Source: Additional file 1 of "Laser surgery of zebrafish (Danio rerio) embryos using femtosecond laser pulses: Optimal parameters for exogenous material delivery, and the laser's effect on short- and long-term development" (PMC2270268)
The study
The authors focus femtosecond laser pulses (800 nm, 80 MHz, spot about 800 nm) on blastomeres of early wild-type zebrafish embryos, vary laser power and exposure time, test delivery of a dye into the cells, and compare later development with untreated embryos.

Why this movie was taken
It shows the laser treatment live on a 2-cell embryo still inside its chorion. White-light images from a CCD camera; no fluorescent marker. Three sequences follow each other: the embryo at 4x and then 60x magnification; laser treatment at 45 mW with 100 ms exposures, 3 in total; then a different location on the same embryo at 45 mW with 500 ms exposures, 2 in total. The laser is aimed near the blastomere-yolk interface through a 60x, 1.0 NA water immersion objective. No clock or scale bar is visible in the first and last frames; the frame interval is not stated.

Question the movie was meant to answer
What, if anything, changes visibly at the targeted spot during and after the laser exposures, and does it differ between the two exposure times?

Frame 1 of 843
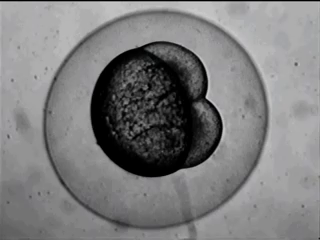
The embryo is a zebrafish at the two-cell stage, about 45 minutes after fertilization at standard temperature, and it looks intact before any laser exposure. Its first cleavage has split the cytoplasm into two rounded blastomeres of similar size, separated by a deep furrow and seated on one side of a single large yolk mass. The yolk is packed with granules that scatter light, so it looks dark and coarse, while the finely granular blastomeres transmit more. The chorion surrounds the embryo, and the wide fluid-filled gap inside it shows that the egg has activated and the chorion has lifted.

In zebrafish, cleavage is meroblastic: furrows do not cut through the yolk, and early blastomeres stay open to it at their bases. Cytoplasm streams from yolk to cells through these bridges, and the cells divide roughly every 15 minutes on maternal supplies.

The experiment will focus femtosecond pulses near the blastomere-yolk interface, through the unopened chorion. Nonlinear absorption should confine damage to the focus, probably opening a small transient pore that the cell can reseal, as wounded eggs do using calcium-triggered membrane fusion. Longer exposures may overwhelm that local repair. Both blastomeres now have smooth, unbroken margins with no leaked cytoplasm, giving the baseline for comparison.

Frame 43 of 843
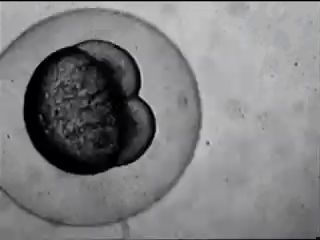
The embryo stays at the two-cell stage and shows no visible biological change. Chorion, yolk and blastomeres move sideways together, with the embryo keeping its orientation inside the chorion, so the operator is almost certainly repositioning the sample. The embryo is neither turning nor contracting. The yolk granules and cytoplasm look smoother only because image detail drops during the move, so this is not evidence of yolk clearing or cytoplasmic flow.

Both blastomeres keep their rounded outlines, and the furrow between them stays deep, with no second furrow yet. That suggests the cortical actomyosin beneath each membrane still holds the cells' shape, and that this stretch is short compared with the roughly 15-minute division cycle. Yolk-to-blastomere streaming may continue but cannot be resolved at this magnification. The untreated baseline therefore holds: handling alone has caused no visible blebbing, leakage or collapse at the blastomere-yolk boundary.

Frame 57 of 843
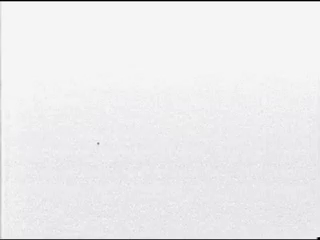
The embryo has dropped out of the record: after the last low-magnification view the picture is uniformly black for several frames and then overexposed, so this interval says nothing about its state. The black stretch is most likely a cut between recordings, and the bright field the first moment of the 60x recording before its exposure has settled. Embryo lysis is a poor explanation, because a burst embryo would leave scattered, light-blocking yolk granules and an intact or torn chorion, and none of these is visible. The single dark speck cannot be identified as a laser wound, since no membrane or cytoplasm is visible around it.

The two blastomeres are presumably continuing their cell cycle out of sight. The last usable baseline remains the intact two-cell embryo, and it should be re-established at high magnification before any change is attributed to the laser.

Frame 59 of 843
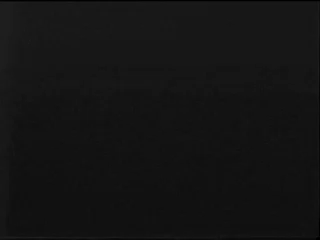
The embryo remains unreadable, and nothing here can be credited to its cells: within two frames the whole field falls from overexposed to nearly dark, with no membrane, furrow, yolk granule or chorion in view. A living two-cell embryo could not do this. Pigment cells do not exist yet, and yolk spilling from a ruptured cell would spread unevenly, as light-scattering granules with edges. The simultaneous loss of light everywhere instead fits a change in illumination or light path, probably part of the switch to the 60x objective. The blocky texture that appears on brightening is compression, not cytoplasm or yolk.

The darkening is also no sign of a laser exposure, since no target is visible and no localized flash, bubble or wound appears. The blastomeres are presumably still intact and progressing through their cycle, but that rests on the earlier low-magnification view, not on this frame.

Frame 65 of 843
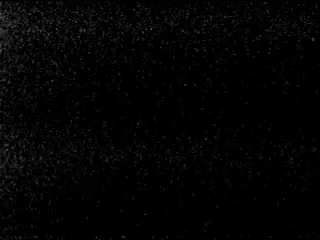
The embryo is still out of view, so this interval shows nothing about its biology. The field goes fully dark and then picks up a faint, fine grain that is strongest along one edge. This grain is most likely camera noise over a little stray light. Yolk granules would sit inside a bounded yolk mass next to clearer blastomeres, and here no yolk margin, furrow or chorion encloses the specks. Cytoplasm leaking from a wound would spread from a point source, and none is visible.

The grain builds up within a few frames, too fast and too diffuse to be cleavage or cytoplasmic streaming. No laser response can be identified either. The blastomeres are probably still cycling on maternal supplies, but their condition before treatment has to be checked again once the blastomere-yolk boundary comes into focus.

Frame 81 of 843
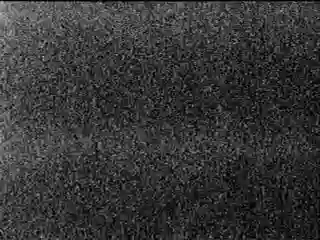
The embryo still cannot be seen, so this interval says nothing new about its blastomeres or yolk. Light returns across the whole field, slowly at first and then quickly in the last few frames, but no membrane, furrow, yolk margin or chorion emerges with it. The grain keeps no stable specks from one moment to the next, as yolk granules or cytoplasmic particles would, so it is most likely amplified camera noise while illumination or the light path is being restored for the 60x view.

A laser exposure is a poor explanation: its effect should start at a micrometre-scale focus, perhaps as a bubble or a local membrane disturbance, whereas this rise is broad and strongest toward one side of the field. The two cells are probably still advancing through their cycle out of sight, and whether their boundary with the yolk is still intact remains to be checked before treatment.

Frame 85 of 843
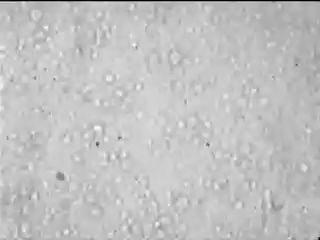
No part of the embryo can be identified yet, although fine detail has returned. The field overshoots to full brightness and then shows round, pale-centred bodies of varied size, scattered evenly from edge to edge with small black spots among them. One black spot sits exactly where the lone speck lay in the earlier overexposed field, when no cell was in view, so the spots are dirt in the light path rather than organelles. The round bodies are probably out-of-focus dirt as well, because a blastomere should also show a membrane, a furrow or a yolk margin, and none is visible. Cytoplasmic granules remain a weaker alternative, and so does the chorion surface, whose pore canals form a fine, regular lattice unlike these irregular bodies.

Nothing gathers at one focus as a laser wound would. With a single clear view, movement cannot be judged, so this field is not a safe pre-exposure reference for the cytoplasm.

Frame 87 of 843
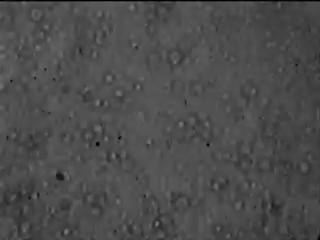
No embryo structure can be identified, and nothing here reports a biological change. The field dims evenly while the round bodies and the black spots both keep their places and spacing, so the camera or light is settling and no cell has darkened. A laser hit should instead leave a bubble, a cleared patch or displaced granules at one focus, and none has appeared.

The persistence of the same bodies across a large brightness change shows that they are real objects rather than camera noise. They still fill the whole field with no membrane, furrow or yolk margin to place them in a cell, so out-of-focus dirt in the light path fits better than granules or vesicles in cytosol. Independent movement of the bodies past the black spots would argue for granules, but two frames are too few to test that. The blastomere-yolk boundary remains unseen, and there is still no close pre-exposure view.

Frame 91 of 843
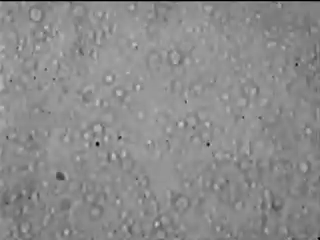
The embryo is still not recognisable, and the field shows no biological response. The view brightens evenly while the round bodies keep their arrangement relative to the black spots, including the cluster and the clearer patch beside it. More pale bodies stand out only because light and image detail have recovered, so no cell has made or gathered granules. No bubble, displaced granules or new clearing marks a laser focus.

The bodies and the black spots have now stayed fixed together through a complete dimming and brightening, as expected if both are dirt in the optical path. Living cytoplasm is not excluded by stillness alone, because zebrafish yolk-rich cytoplasm is crowded and its bulk flow takes minutes, but no membrane, furrow or yolk boundary supports that reading. Either the embryo's shape coming into view or independent motion of the bodies would settle it.

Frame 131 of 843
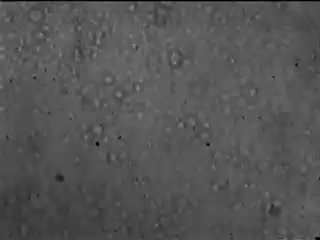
The embryo shows no identifiable response here, but its edge or the chorion is probably entering the light path. A broad shadow spreads in from one side, then a narrow, curved dark edge slides in on that same side, and both are gone by the last frame, when the whole field dims. A moving edge fits an object carried by the stage better than a light adjustment alone, although cell margin and chorion cannot be told apart this far from focus.

The round bodies keep their positions relative to the black spots while the shadow advances. Granules carried by a moving embryo should shift together, and freely suspended ones should jostle independently; these do neither, so they are most likely out-of-focus dirt on the optics and should not serve as a pre-exposure reference. They fade broadly and partly return, which is neither granule dissolution nor a local laser wound. The blastomeres' condition remains unknown.

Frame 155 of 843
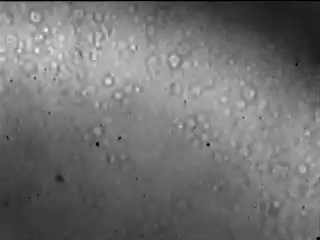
A rounded edge of the embryo is probably passing through the view, still far out of focus, as the operator moves it toward the target. A curved, light-transmitting band lies between two darker zones and sweeps sideways without breaking up, quickly at first, then with a near pause, then further. The stop-and-go motion fits stage movement better than cortical contraction or cytoplasmic streaming, which would deform or carry material within the cell.

The darkest zone first appears as a curved band with light on both of its sides, so it is probably the steep cell edge bending light away rather than a bulk of yolk. The bright band beside it may be blastomere or perivitelline fluid, but with no sharp membrane or furrow these identities are guesses. The round bodies hold their positions beside the black spots while the band slides past, brightening where it backlights them, as dirt in the optical path would. No localized bubble or wound appears, so the blastomere-yolk interface still lacks a high-magnification baseline.

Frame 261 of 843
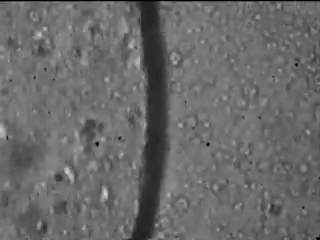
The embryo's outer margin has come into focus at high magnification, giving the first usable close view of its surface before a laser response. Coarse granules and vesicles fill the convex side of a smooth, unbroken margin, while the far side now holds only the fixed specks seen earlier, so it is probably perivitelline fluid. That lack of cell contents argues against the furrow between the two blastomeres.

The thick dark band is most likely the steeply curved cell edge bending light out of the objective, since a plasma membrane is only nanometres thick. The chorion probably lies at another depth: while the cell margin was still blurred, dark particles and a finely stippled band sharpened briefly outside it and moved with the embryo, perhaps debris and pore canals on the chorion.

Mottled, ring-like bodies cross the view first, then the border appears and sharpens, and finally its orientation swings as the operator follows the curve. The contents shift with the view, so streaming cannot be separated from stage movement. Whether this is blastomere or yolk cell remains uncertain. No bubble, breach or leakage is visible, which fits an intact cortex.

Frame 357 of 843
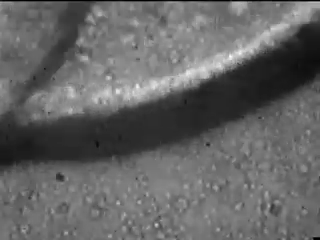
The embryo shows no visible biological response; instead the operator follows the free surface of what is probably one blastomere from one junction to the next. The fixed specks stay put while the embryo slides past, and both margins remain continuous.

Early on, two rounded, finely granular bodies meet at a corner from which a broad dark shadow runs inward. Both sides look alike and bulge outward, so this is probably the cleavage furrow between sister blastomeres. Later a second, thinner boundary splits off from the outer margin, the outline dips only slightly, and the contents beyond it are coarser and patchier, as yolk should be. In the low-magnification view each blastomere likewise lies between the furrow and the yolk. The second junction is therefore probably the blastomere-yolk interface, the intended target; the view overshoots it and then returns.

Cortical tension probably keeps the surface rounded and the notch distinct. The bright rim is probably refraction at the curved edge, not gathered granules. With no bubble, bleb or leakage visible, this junction provides a better pre-exposure baseline.

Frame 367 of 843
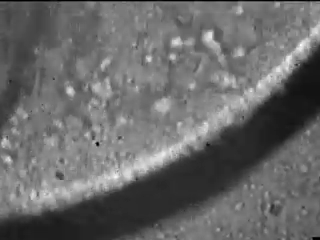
The blastomere shows no visible response yet; the operator has moved past the junction and deeper into the cell, so more of its cytoplasm is in view. The outer margin and the pale bodies inside shift together, keeping their spacing, as expected from stage movement. Any streaming is too slow to separate from it over so few frames.

The interior is a fairly smooth, translucent matrix with well-separated bodies of mixed size, including an elongated one that may be adjoining granules. Packed yolk should look more crowded and opaque, so this favours blastomere cytoplasm carrying yolk granules and vesicles, though no label confirms it. The inner boundary softens as it leaves the view, perhaps where the furrow or yolk interface slopes out of focus.

The margin stays smooth and convex, consistent with an intact cortex under tension. The black spots now overlying the cytoplasm are the same fixed dirt, not laser wounds, and no bubble or leakage is visible.

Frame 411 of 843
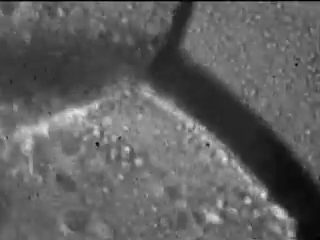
The blastomere shows no visible laser response; the operator crosses its interior and retraces its free surface back to the corner inspected earlier. Granules streak at first along the changing direction of travel and sharpen when the movement slows, so the streaks are motion blur, not cytoplasmic streaming. A shaded inner border stays on one side during the crossing, as expected where the cell abuts the yolk.

At the corner, the angle of the two surfaces, the diffuse shadow running inward and the granules beneath the margin match the earlier view closely, so this is the same junction, probably the cleavage furrow between the sisters. Its unchanged shape means the furrow has neither deepened nor regressed measurably in between, and handling has not disturbed the cortex. In such contacts, the angle reflects cortical tension balanced against adhesion, so the preserved corner suggests both cortices still bear tension. Without a bubble, breach or leaked granules, this is a repeat pre-exposure view of the same cells, not a new candidate site.

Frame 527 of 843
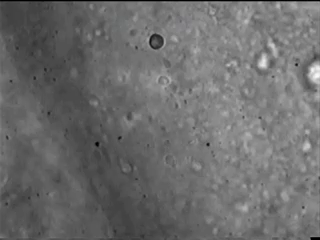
The embryo's cytoplasm has now answered two laser exposures, each with a round, dark-rimmed body that appears abruptly at nearly the same spot beside a diffuse shaded band, likely the sloping blastomere-yolk interface. The first appears at frame 497 in an empty spot, shrinks at once and is gone by about frame 505, leaving no clear mark. The second, about one and a half times as wide, appears at frame 519 and has already lost roughly a sixth of its diameter. Neighbouring vesicles and granules keep their places, so neither stage movement nor streaming explains these bodies.

They are probably gas bubbles. At 80 MHz, heat accumulates in the focus within microseconds (PMC8534476), and residual gas, unlike vapour, can last from milliseconds to seconds (PMC9643501). Surface tension would keep the bubble round and drive the gas back into solution.

Beforehand, the operator passed from the furrow along the sister cell's unbroken margin to its junction with coarser contents, probably yolk; then the movie cut to this still field, probably the 100 ms series. No granules leak or scatter, so damage looks local, though a membrane pore would be invisible here.

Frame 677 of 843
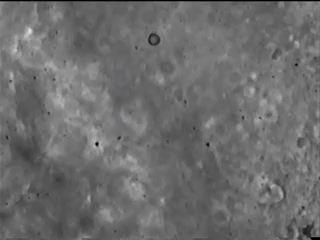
The embryo's cytoplasm is answering repeated laser exposures with bubbles that form and then shrink away, and at the first target each hit leaves more behind. The second bubble shrinks toward one side of the spot and is gone by about frame 549, leaving a faint irregularity. A third, at least as wide at first, appears at frame 561 and is gone by about frame 583. Where it stood, an arched dark mark remains until the view ends, probably disrupted cytoplasm or membrane. Three bubbles at this site match the three 100 ms exposures. Water vapour alone would condense within microseconds, so persistence over movie frames favours slowly dissolving gas.

The movie then cuts to another location, probably the 500 ms series; the new texture is not cell reorganization. Its contents already drift slowly before any exposure. At frame 643 a bubble appears, about a third wider than the largest at the first site, and it has now shrunk to about half its peak diameter. It has already outlasted all three earlier bubbles, so the longer exposure probably produced more gas.

Granules and vesicles at the first site keep their positions, and no leakage is visible at either. Damage looks local, although neither membrane poration nor resealing can be seen.

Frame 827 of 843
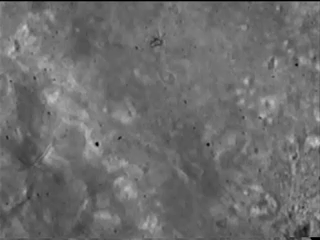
The cytoplasm takes a second hit at the 500 ms target and keeps a crumpled dark mark there. The earlier bubble is gone by about frame 691, leaving only a faint texture. At frame 707 a new one appears at nearly the same focus and swells over a few frames to about a fifth wider than its predecessor's peak. A brief bright spot at its edge is probably laser light or plasma glow during the exposure. The bubble then shrinks, as dissolving gas would, and is gone by about frame 791. The crumpled structure emerges beside it and outlasts it, so it is not just bubble remnant; it is probably heat-coagulated protein or torn membrane. The last 100 ms exposure also left a mark, of similar area and still present when that view ended, so repeated hits at one spot may matter as much as their length.

The surrounding contents keep the slow drift that began before the first exposure here. One vesicle near the target, steady in that direction until then, now moves away from it by about a quarter of the bubble's peak width, and another distorts. That may be flow set off by the hit. Nothing converges on the wound, as strong actomyosin contraction might cause, and no leakage is visible.

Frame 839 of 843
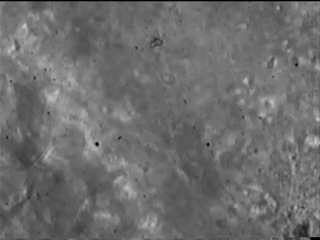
The cytoplasm keeps the mark of the second 500 ms exposure: the crumpled dark structure neither fades, spreads nor closes up, and no bubble returns. Dissolving gas should have shrunk further, so this strengthens the case for coagulated protein or torn membrane.

Around it, the contents still move a little. The mark and the ring-like vesicle near it shift slightly together, out and back, while a pale granule cluster farther away slides past the fixed specks on its own and dims slightly, perhaps leaving the focal plane. The mark stays equally sharp, which weakens focus drift of the whole field as the cause. Because the mark travels with its neighbour, it is probably held in the surrounding cytoplasm or in a structure that moves with it.

No granules stream out or gather at the wound, so visible damage remains local. With different locations, few exposures, and membrane pores and resealing invisible, the movie cannot establish recovery or survival.

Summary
The zebrafish embryo begins intact at the two-cell stage (frame 1): two cytoplasm-rich blastomeres sit on one yolk mass. In zebrafish generally, early cleavage leaves blastomeres open to the yolk, and cortical actomyosin tension helps keep them rounded. The embryo is unreadable during the cut to 60x and the search (about frames 45–155); the round bodies seen then are fixed dirt. From about frame 233 to 479 the operator follows smooth, unbroken margins past the probable cleavage furrow (viewed twice, unchanged) and two probable blastomere-yolk junctions, so both cortices look intact before treatment.

At the first target, three round, dark-rimmed bodies, probably gas bubbles, appear abruptly at frames 497, 519 and 561, and each shrinks away. At a second location two larger ones appear at frames 643 and 707 and also shrink away, the last by about frame 791. Marks remain where repeated bubbles stood: an arched one at the first site, a crumpled one at the second, still present at frame 839. No granules visibly leak. Frame numbers serve as times because the interval is unknown.

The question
Yes, the targeted spot changes, and the response differs between exposure times. Three bubbles, then two, match the stated three 100 ms and two 500 ms exposures, so the assignment is strong although no exposure is labelled. The 100 ms bubbles start at relative widths of about 1, 1.5 and 1.5 and last roughly 8, 28 and 22 frames. The 500 ms bubbles peak at about 2 and 2.4 on the same scale and last roughly 46 and 82 frames. Longer exposure therefore gave larger, longer-lasting bubbles here.

Lasting damage does not separate the two so clearly. At both sites the mark grows with repeated hits: little or nothing after the first, and a distinct mark after the last. The final marks cover similar areas, and each persists until its view ends, after about 32 frames at the first site and at least 48 at the second. With one location per setting and different exposure counts, the movie cannot separate exposure time from site or repetition. Poration, resealing, dye entry and survival cannot be seen here.

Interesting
1. The marks outlast their bubbles at both sites and build up with repetition. They could be coagulated protein, torn membrane or a repair patch of fused vesicles. I am confident that they persist to the end of each view, but not of their identity. Membrane and actin reporters, followed by electron microscopy of the marked sites, could separate these.

2. Contents at the second site already drift slowly before its first exposure, while those at the first site hardly move, so most of this motion is not a wound response. After the second 500 ms hit, however, one nearby vesicle moves away from the target by about a quarter of the bubble's peak width. Confidence is good for the movement and low for its cause. Tracking particles through focal stacks before and after exposure, with unexposed controls, would test it.

3. No granules visibly converge on the wound. Injury may lie below the cortex, or the actomyosin response may be weak, delayed or out of view. Confidence is low, because actin and calcium are unlabelled. Imaging calcium, RhoA and F-actin while moving the laser focus from membrane to deep cytoplasm would distinguish these.

